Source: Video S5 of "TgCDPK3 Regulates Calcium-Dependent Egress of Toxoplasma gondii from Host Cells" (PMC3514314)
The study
The authors disrupt the gene for TgCDPK3, a plant-like calcium-dependent protein kinase, in Toxoplasma gondii, a parasite that multiplies inside host cells within a membrane-bound vacuole. They compare knockout and parental parasites grown in human foreskin fibroblasts.

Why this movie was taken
It tests the vacuole membrane in the knockout (ΔTgCDPK3); a separate movie shows wild type. The parasites transiently express DsRed with a signal peptide that exports it into the vacuole space, so the fluorescence reports where the vacuole contents are. They were grown about 30 h and pre-treated with cytochalasin D, which disrupts actin filaments and so blocks parasite gliding. The calcium ionophore A23187 (8 µM) is added at about 30 s. Left panel: transmitted-light view; right panel: fluorescence, taken to be DsRed (panels are not labelled). One image every 10 s; the printed clock (min:s) runs from 00:00 to 10:00. No scale bar is seen in the frames supplied.

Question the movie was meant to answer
Does the distribution of the DsRed signal change after ionophore is added, and if so, when and how?

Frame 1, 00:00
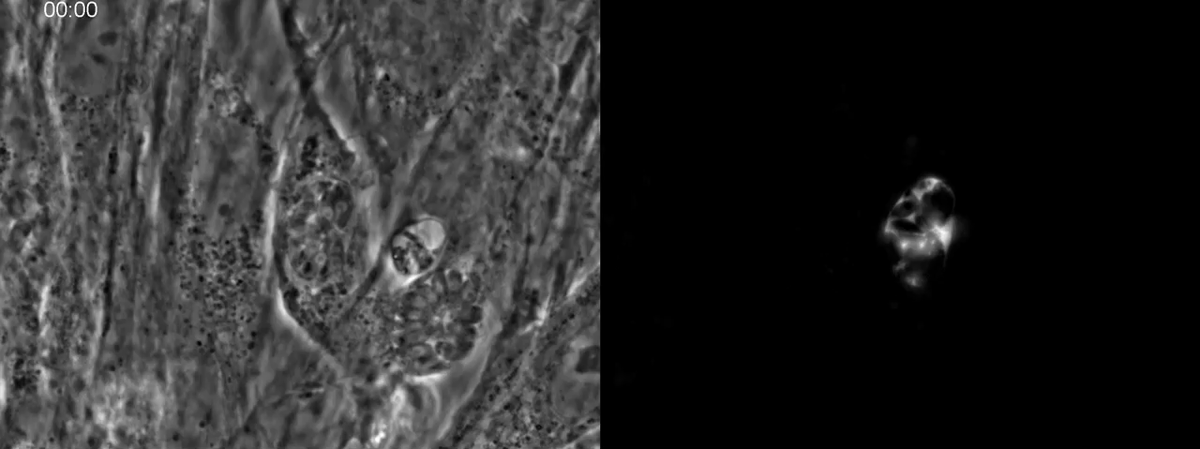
Toxoplasma parasites are living inside fibroblasts, each clone enclosed in a parasitophorous vacuole whose membrane separates it from host cytoplasm. In earlier work, rising parasite calcium triggered egress: calcium-dependent kinases promoted microneme secretion, the secreted perforin-like protein TgPLP1 permeabilised the vacuole membrane, and actin-myosin gliding carried the parasites out. A23187 forces that calcium rise, while cytochalasin D removes gliding, so any loss of DsRed should report membrane permeabilisation rather than mechanical rupture by moving parasites. The test is whether parasites lacking TgCDPK3 still permeabilise the membrane, and how quickly.

Before ionophore, the reporter vacuole is holding its contents. If the two panels share a scale and origin, the DsRed overlies the parasite-packed vacuole in the central fibroblast, filling the spaces between parasites and leaving their bodies as dark gaps, with brighter pockets where the lumen is probably wider. No comparable signal fills the surrounding host cytoplasm, so the membrane appears to be retaining a protein the size of DsRed. The neighbouring vacuole holds parasites in a rosette, the usual result of repeated synchronous division, but is dark, probably because its founder did not take up the transient plasmid; it can report parasite shape and movement, but not leakage.

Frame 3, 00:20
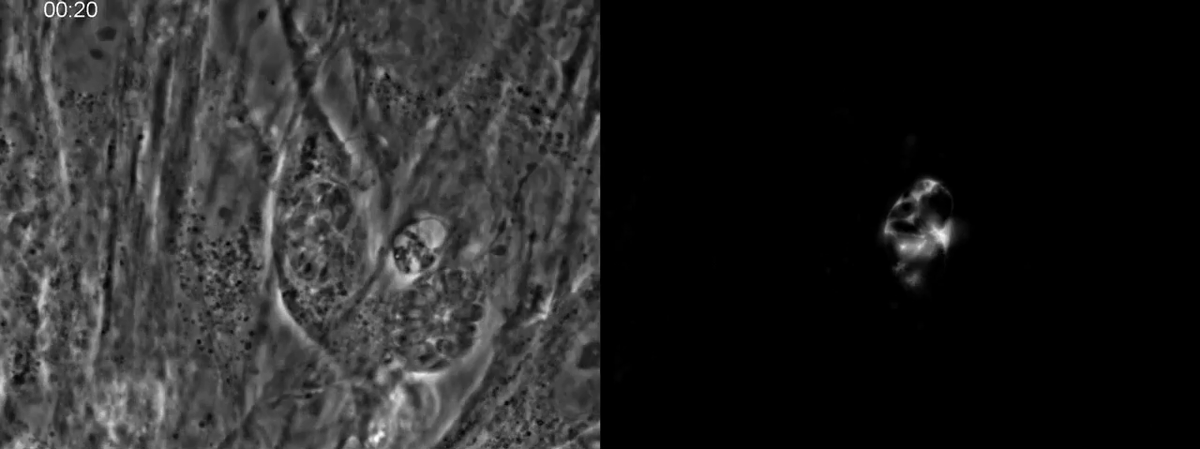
The reporter vacuole is still holding its contents. DsRed keeps outlining the same parasite bodies and pooling in the same wider parts of the lumen, with no haze spreading into the host cytoplasm. By the stated timing the ionophore has not yet been added, so this is a short baseline: the membrane shows no pre-existing leak despite cytochalasin D and the loss of TgCDPK3. The fluorescence appears to be rescaled so that its brightest point stays near the top of the display, so slow dimming by bleaching could be hidden; haze in the host relative to the lumen is the readout that matters.

The parasites keep their arrangement in both vacuoles, as expected for resting intracellular parasites; this cannot yet be credited to the actin block. The fibroblast layer around the rosette is already shifting slightly and losing contrast, probably from movement of the monolayer or dish and a small focus change, so neither is a response to ionophore.

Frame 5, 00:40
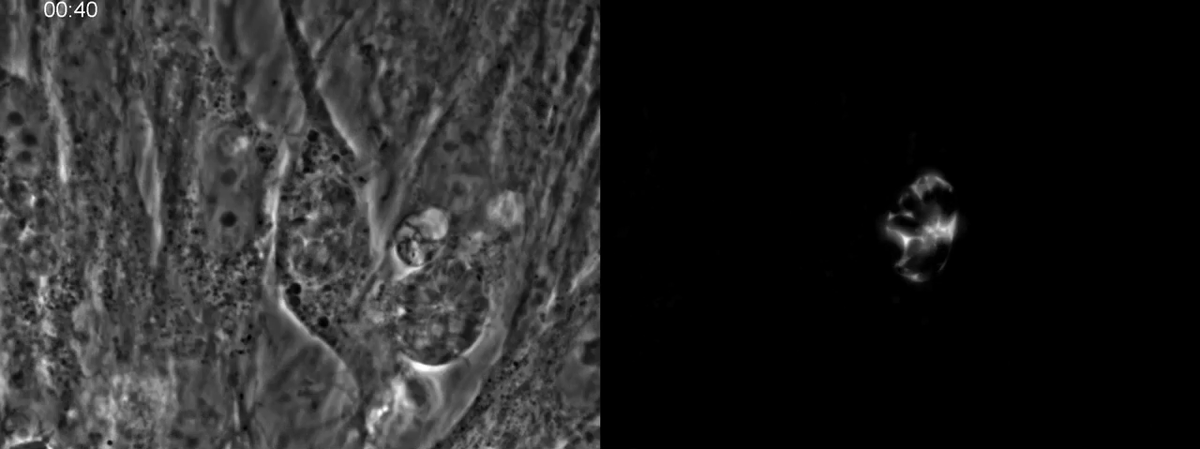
The vacuole is still retaining its DsRed about 10 s after the stated ionophore addition, so the membrane shows no sign of permeabilisation. DsRed still fills the clefts between the dark parasite bodies, now with crisper edges, and no haze enters the host cytoplasm. The lumen appears rearranged, with the lower pool now a sharp rim, but this arose in a single step between 00:20 and 00:30, together with a focus change across the fibroblast layer, and then held steady. It is therefore probably a different optical section through the same space, set by the disturbance of adding medium.

The parasites have not visibly moved apart, and the rosette's blurring has the same focus explanation. The rosette's host region has shifted by about a tenth of the vacuole's width, more than the reporter's cell has, so the monolayer is deforming unevenly; this began before the addition. A23187 may already be raising calcium, but nothing here reports calcium or microneme secretion, and a few seconds' retention cannot yet be called a knockout delay. The pale round body that appears and shifts over the fibroblasts is probably loose material carried by the added medium; it does not come from the reporter vacuole, so it is not evidence of egress.

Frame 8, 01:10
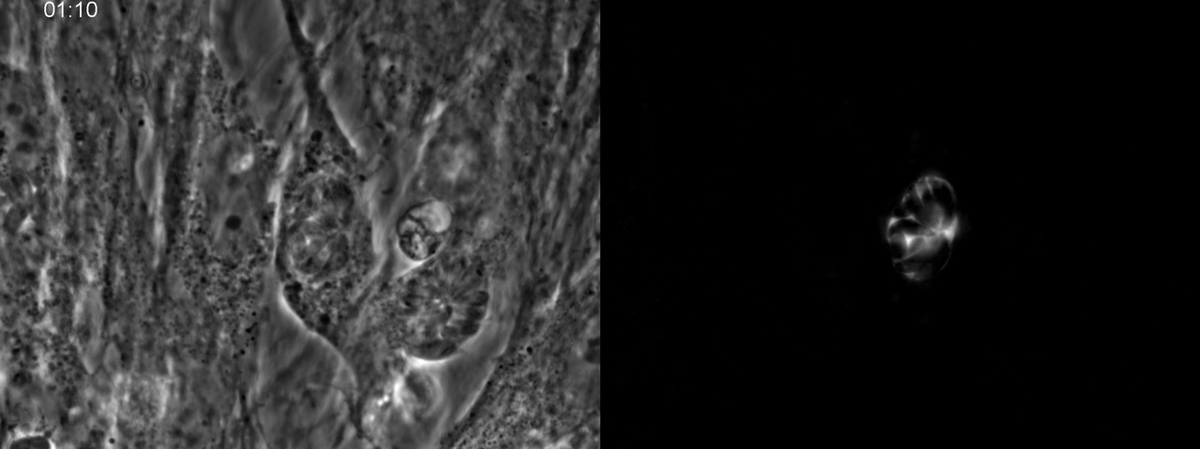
The reporter vacuole is still retaining its DsRed about 40 s after the stated ionophore addition, so its membrane has not become detectably permeable to the reporter. Within an essentially unchanged outline, however, the lumen's pattern has changed between 00:50 and 01:10: broad bright pools have given way to fine seams radiating between parasite bodies, with a thin rim along the vacuole boundary. DsRed has been redistributed within the image of the lumen, with no haze in the host cytoplasm.

The parasites in the dark neighbouring vacuole also come to look more elongated and radial over the same seconds. Rising calcium could be making parasites in both vacuoles change shape or shift slightly despite cytochalasin D, but fibroblast nucleoli and other host detail change in sharpness too, so part or all of this is probably focus. No parasite leaves either vacuole. The vacuole of wild-type parasites in the matching movie is also still intact at this time, so retention here is not yet a knockout effect.

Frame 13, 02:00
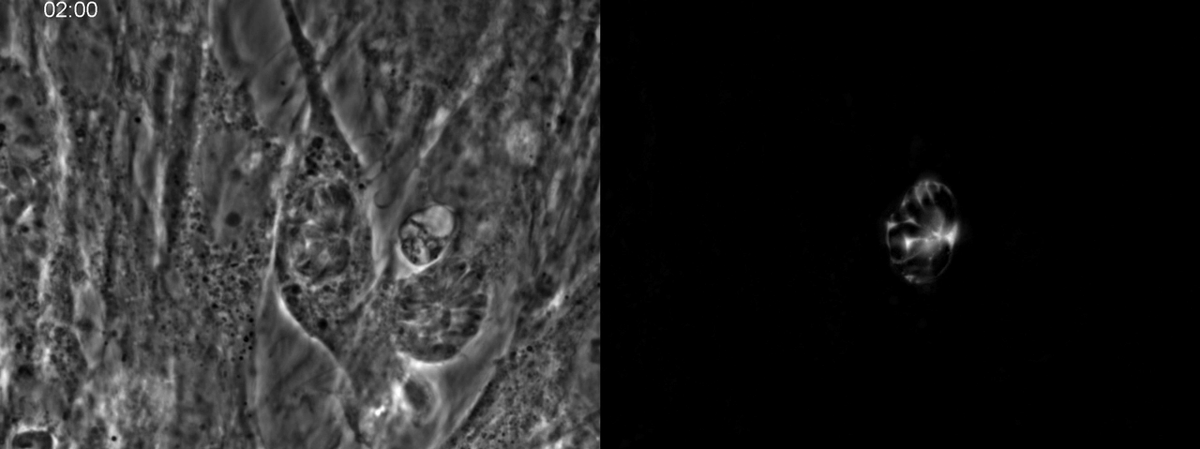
The reporter vacuole is still holding DsRed about 90 s after the stated ionophore addition, so the membrane remains a barrier to a protein of this size. Bright seams persist between the parasite bodies, the thin rim still marks the boundary, and no haze builds up in the host cytoplasm. This is the first real divergence from normal parasites: in the matching wild-type movie, DsRed first enters the host cytoplasm at about 01:40, 70 s after addition, and by 02:00 surrounds the host nucleus. Either the knockout parasites have not yet released enough pore-forming protein, or its action is still too small to detect. With one vacuole of each kind, the difference shows a delay here but not how variable the timing is.

The parasites stay packed in both vacuoles. Those in the unlabelled rosette gradually stand out as longer, radially arranged bodies, and the reporter's dark gaps shift slightly to match. A calcium-driven shape change is possible, but a host nucleolus fades over the same period, so drifting focus probably contributes. Nothing resembles gliding or egress, as cytochalasin D would predict.

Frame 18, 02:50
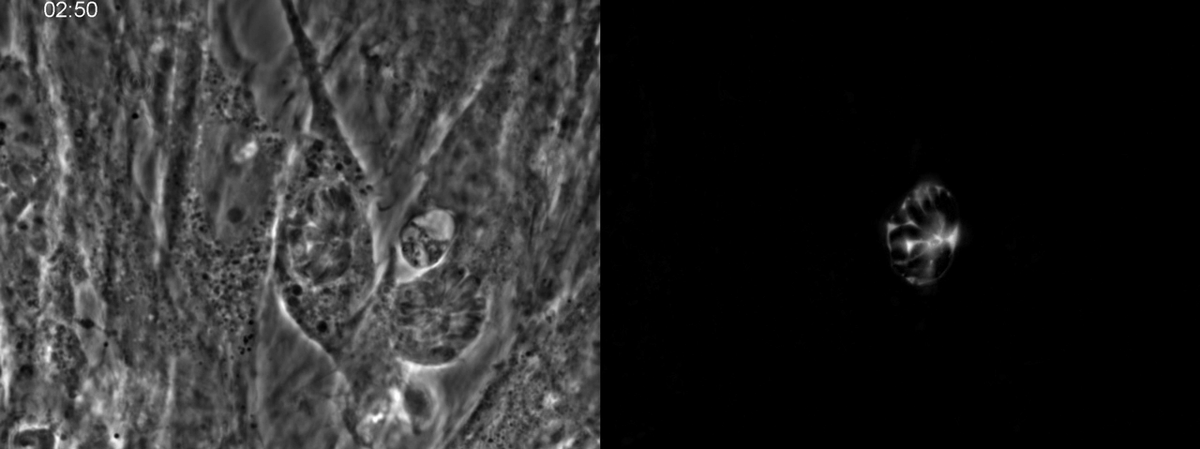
The reporter vacuole is still retaining its DsRed about 140 s after the stated ionophore addition, so the knockout's vacuole membrane has not become detectably leaky. DsRed still occupies the seams between parasites and the bright central junction, with no haze building up in the host cytoplasm. The broader glow among the upper parasites has gradually resolved into narrower radiating seams. This probably reflects small shifts in parasite packing or in the optical section. The vacuole is also very slightly less elongated than at the start, which suggests slow rounding.

The parasites remain packed in both vacuoles, and the unlabelled rosette keeps its radial arrangement, with none gliding out. Their continued confinement fits the cytochalasin D block, so it says nothing separate about TgCDPK3. Retention does: by this time the wild-type vacuole in the matching movie has lost most of its DsRed to its host cell and its parasites are outlined by bright fluid-filled gaps. Sustained retention without TgCDPK3 therefore fits weak or delayed release of pore-forming protein, though only one vacuole of each kind is compared.

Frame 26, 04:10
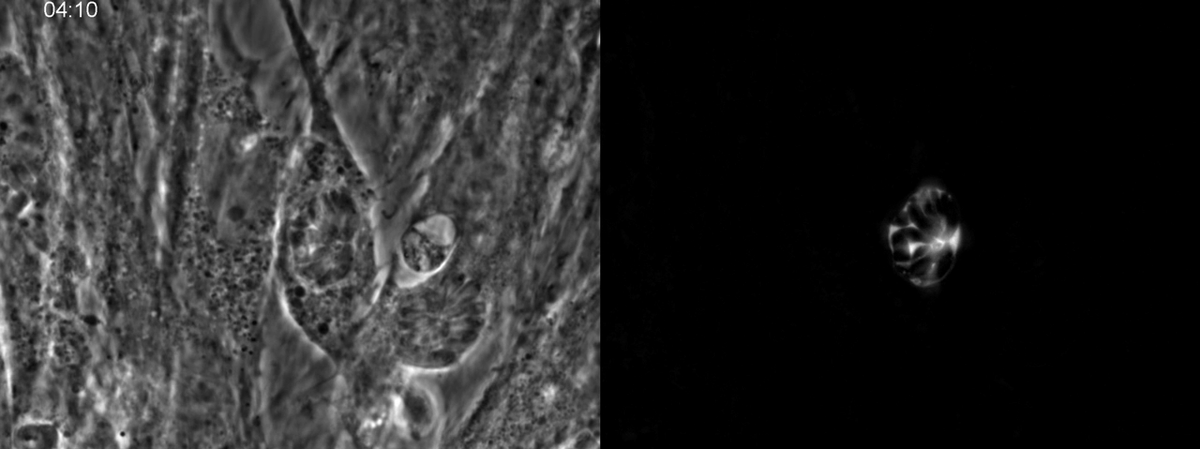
The reporter vacuole is still retaining its DsRed about 220 s after the stated ionophore addition, so the knockout's vacuole membrane remains a barrier to the reporter. The pattern inside is almost unchanged since 02:50: DsRed still fills the bright junction, the compact triangular pool across the vacuole from it, the same curved seams and the thin rim. The parasites are therefore holding their places around a stable network of lumen, and no haze builds up in the host cytoplasm. In the matching wild-type movie, the reporter had already spread through the host cell and drained from most of the vacuole by this time.

The parasites stay packed in both vacuoles, with none leaving. The reporter vacuole continues to lose a little length without widening, so it is rounding slowly, perhaps as tension in its host cell changes. The host edge beside it changes modestly; A23187 also acts on fibroblasts, though focus may contribute. Prolonged retention fits weak or delayed pore-forming activity without TgCDPK3.

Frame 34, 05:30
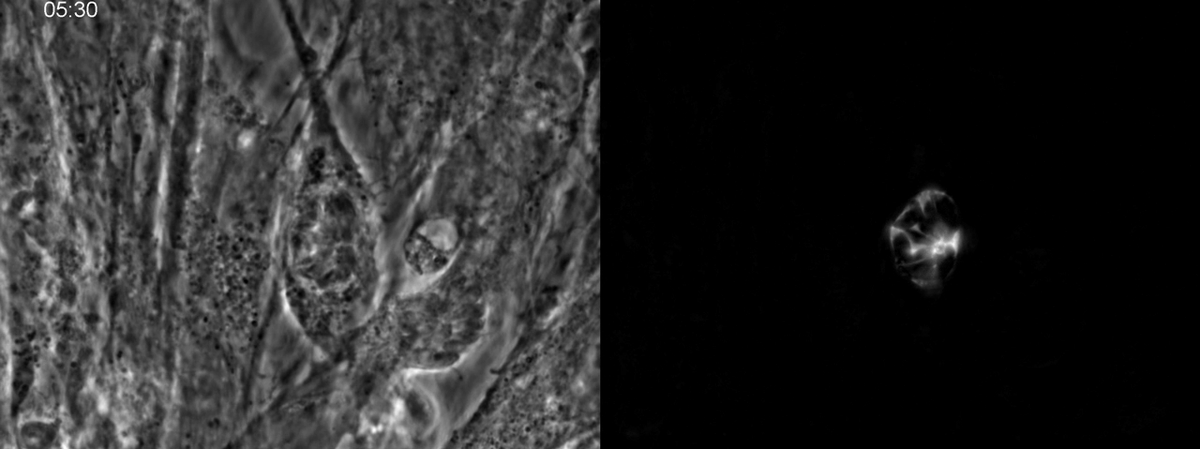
The reporter vacuole is still retaining its DsRed five minutes after the stated ionophore addition, so the knockout's membrane remains a barrier to the reporter. DsRed still marks the bright junction and the seams running from it, and no haze builds up in the host cytoplasm. Its finer curved seams merge into broader, softer ones between 04:20 and 04:40, then change little. Fibroblast fibres come into view and other host detail blurs in that same step, so this is probably a focus jump; the fainter lower seams are not good evidence of leakage. The vacuole is now about a tenth shorter than at the start and no wider, so it is slowly rounding while it stays sealed.

The unlabelled rosette's parasites lose their long radial look in the same step and appear as shorter, rounder bodies. This weakens the earlier suggestion of a calcium-driven shape change. No parasite leaves either vacuole. Such long retention fits delayed or reduced pore-forming activity without TgCDPK3, although the movie does not show whether secretion, or the ionophore's calcium rise itself, is what falls short.

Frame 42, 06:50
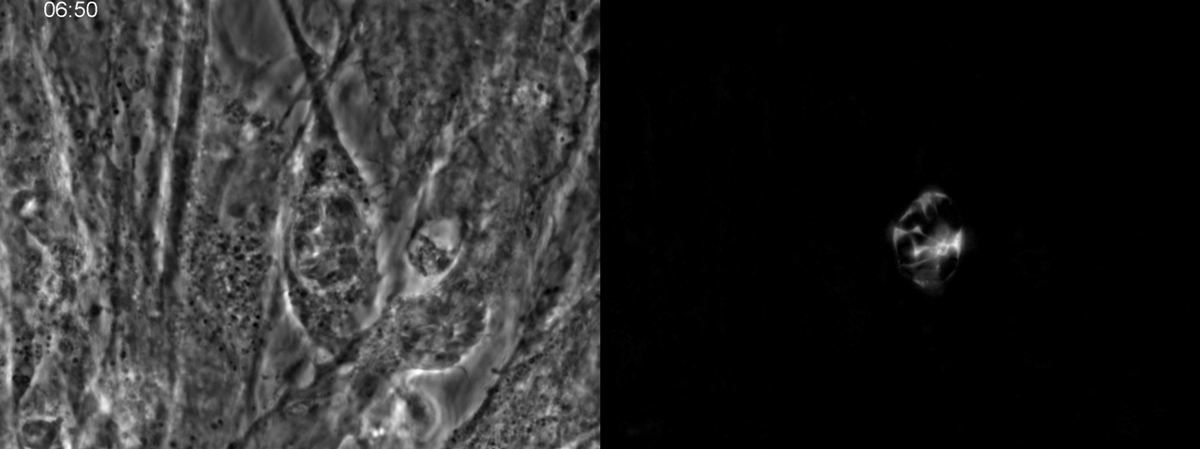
The reporter vacuole is still retaining its DsRed more than six minutes after the stated ionophore addition, so the knockout's membrane remains a barrier to the reporter. DsRed still fills the bright junction, and the seams and rim in the lower part of the vacuole are slightly clearer than at 05:30, which fits a small focus drift. No haze builds up in the host cytoplasm. The vacuole keeps rounding: it is now roughly an eighth shorter than at the start, with almost no change in width.

The unlabelled rosette's parasites again show more radial, elongated outlines, which strengthens the focus explanation for their earlier change, although small parasite movements remain possible. No parasite leaves either vacuole. The granular patch seen over a neighbouring fibroblast is probably the pale loose body that came in around the time of addition and has wandered over the layer since, so it is not evidence of a fibroblast response to calcium. Continued retention fits weak or delayed pore-forming activity without TgCDPK3.

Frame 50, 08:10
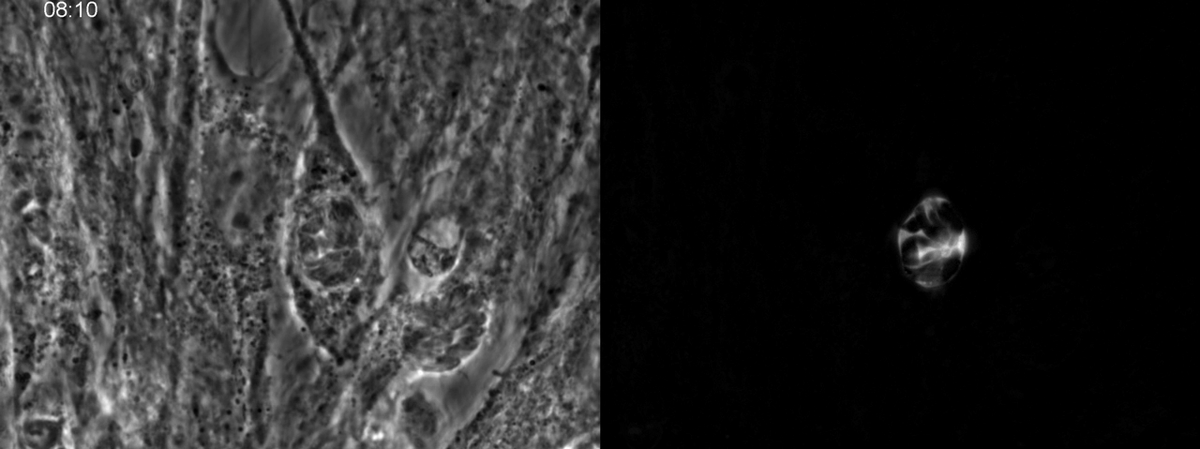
The reporter vacuole is still retaining its DsRed about 7 min 40 s after the stated ionophore addition, so the knockout's membrane remains a barrier to the reporter. DsRed still fills the bright junction and the seams around the same parasite bodies, with no haze in the host cytoplasm. The vacuole is now about 15% shorter than at the start and no wider, so it has been rounding gradually rather than leaking.

Its host cell is beginning to draw in: the lower tail becomes shorter and granules gather closer to the vacuole, while the long upper process is still continuous. A ridge beside the cell and a boundary below it fade as well, through host remodelling, focus or both. Calcium-driven contraction or actin disruption could drive the shortening. The pale patch that travels away is probably the loose body that has been wandering over the layer, so it does not show a cell edge withdrawing.

The unlabelled rosette starts to change differently from the reporter vacuole: the gaps between its parasites and the rim around them are brightening. None leaves. Slight fluid entry or loosening would do this, though focus could contribute.

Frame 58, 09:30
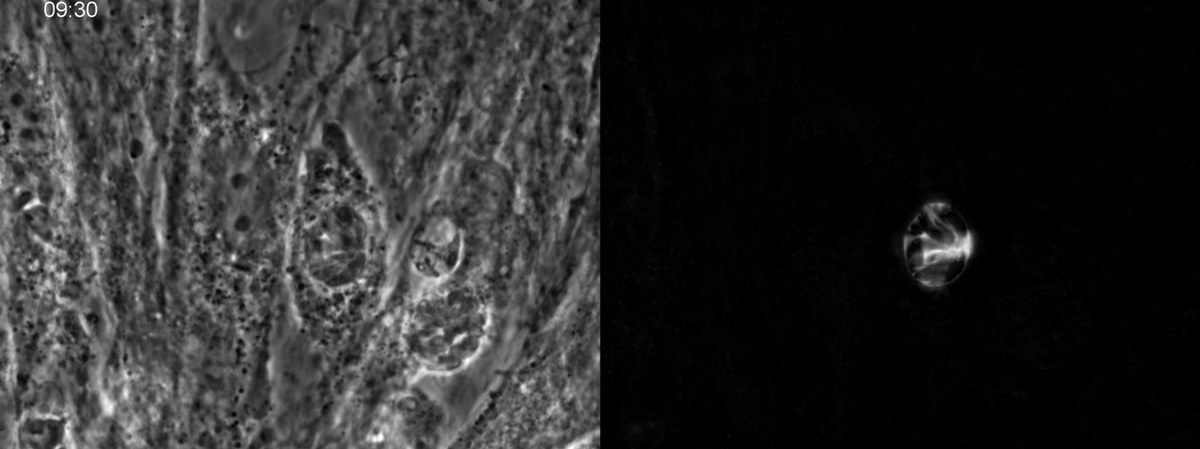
The fibroblast holding the reporter vacuole loses its long upper process, which breaks, and the cell shortens further. At 08:20 the process is still continuous but pinched; by 08:30 it has parted, with at most a fine strand between the pieces. The outer piece draws away in the opposite direction behind a dark, swollen end, so the process itself gave way under tension rather than peeling off at its tip. Between 09:00 and 09:10 the cell's tapered stump sheds a small bead and snaps into a blunt end. Thinning and beading fit a cytoskeleton weakened by cytochalasin D and strained by ionophore-driven contraction, but neither cause is measured.

The vacuole becomes still rounder, continuing a trend that began well before the break, yet it retains its DsRed nine minutes after the stated addition. The junction and seams stay bright, with no haze in the crowded cytoplasm, so the knockout's membrane withstands this deformation too.

The unlabelled rosette changes progressively: its outline rounds, and bright gaps open between parasites that no longer look tightly pressed. The reporter vacuole in the same field shows no such gaps, so focus alone is unlikely. In the wild-type movie, similar gaps opened after the vacuole leaked, so this dark vacuole may be admitting fluid.

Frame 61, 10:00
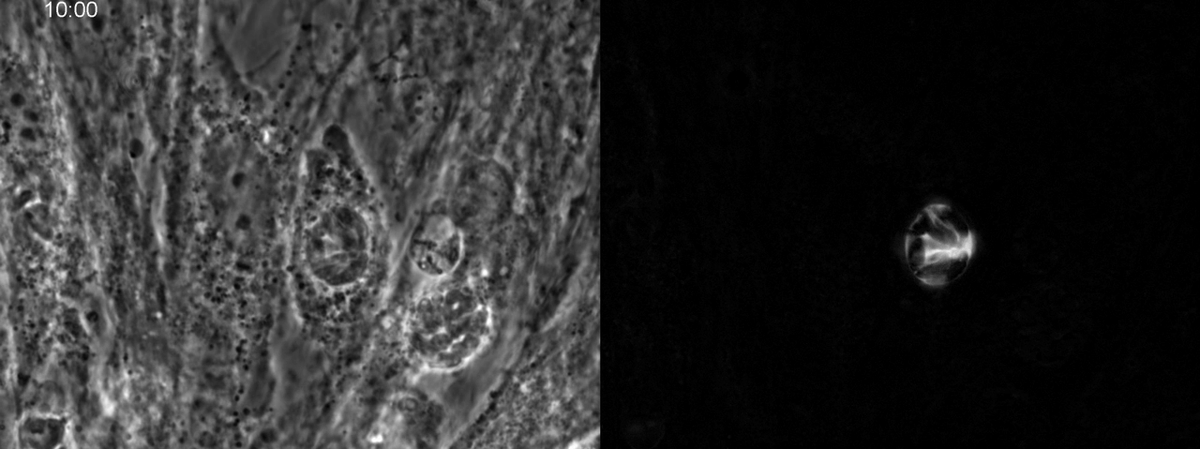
The reporter vacuole ends the movie still holding its DsRed, about nine and a half minutes after the stated ionophore addition. The bright junction, the seams between parasites and the thin rim all persist, and the host cytoplasm beside it is no brighter than the distant background. The faint glow now seen everywhere is not leakage, because it is uniform; it probably reflects display scaling as the reporter bleaches. The vacuole has gone from clearly oval to nearly round, about a fifth shorter and no narrower.

The host's recoil has nearly stopped: its blunt upper tip barely moves, as expected once tension is released. In the unlabelled rosette, bright gaps continue to open around the parasites, roughly doubling since 07:20, and none leaves. This looks like the gap-opening that followed leakage in the wild-type movie, so late permeabilisation of this vacuole is plausible, but without DsRed it cannot be confirmed.

In the reporter vacuole, then, DsRed shifts only within the lumen, whereas the wild-type vacuole leaked 70 s after addition. Permeabilisation without TgCDPK3 is delayed beyond this window or undetectably weak. More vacuoles are needed, and nothing here shows which step, from calcium rise to pore formation, fails.

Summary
Toxoplasma parasites multiply inside a vacuole whose membrane separates them from fibroblast cytoplasm. In earlier work on normal parasites, rising parasite calcium triggered secretion of the pore-forming protein TgPLP1, and parasites without it failed to permeabilise the membrane when immobilised with cytochalasin D [PMC6294395]. Here A23187 is stated to raise calcium from about 00:30, cytochalasin D blocks gliding, and exported DsRed tests the membrane of parasites lacking TgCDPK3.

The reporter vacuole held DsRed around its parasites at baseline and kept it until 10:00. Within the lumen, broad pools gave way to fine seams between 00:50 and 01:10, and the seams softened in one step near 04:30, both mostly through focus. The vacuole rounded slowly throughout, losing about a fifth of its length without widening. Its host cell drew in, and the long upper process pinched and broke between 08:20 and 08:30, its two pieces recoiling apart. From about 07:20 the unlabelled neighbouring vacuole changed: bright gaps opened steadily between its parasites. No parasite left either vacuole.

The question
DsRed changes its pattern inside the vacuole but does not detectably escape. Frames 01:10, 04:10, 06:50 and 10:00 all show it in seams and a bright junction between parasites, and the host cytoplasm beside the vacuole never rises above distant background. In the matching wild-type movie, DsRed enters the host cell at about 01:40, 70 s after addition, fills it by about 02:20, and is mostly gone from the vacuole by 02:50. This knockout vacuole therefore fails to release DsRed for at least eight times as long, which supports a role for TgCDPK3 in timely permeabilisation. Other TgCDPK3 mutants also permeabilise their host cells late, although their microneme secretion outside cells seemed normal [PMC3510250]. The comparison rests on one labelled vacuole of each kind, with no calcium or secretion readout. The display is rescaled in each frame, so slow dimming or a very small leak would be missed.

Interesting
First, the unlabelled vacuole's parasites become outlined by bright gaps, whose area roughly doubles between 07:20 and 10:00 while the reporter vacuole in the same field shows little change. In the wild-type movie, such gaps opened after DsRed leaked. Late permeabilisation or fluid entry is therefore plausible, with moderate confidence; focus or host contraction could contribute. Repeating this with every vacuole labelled, imaged for longer and with reporters of different sizes, would test it.

Second, the host's process breaks in the middle and both pieces recoil. Tension from calcium-driven contraction may exceed what a cytoskeleton weakened by cytochalasin D can bear. The break is clear; its cause is uncertain. Uninfected fibroblasts given each drug alone, with and without a myosin inhibitor, would separate these.

Third, the reporter vacuole rounds from early in the movie, well before the break, while staying sealed. Easing of the host's elongating tension, or slow swelling in depth, could do this; the trend is clear and its basis is a guess. Three-dimensional imaging would show whether volume changes, and uninfected-drug controls whether the host drives it.

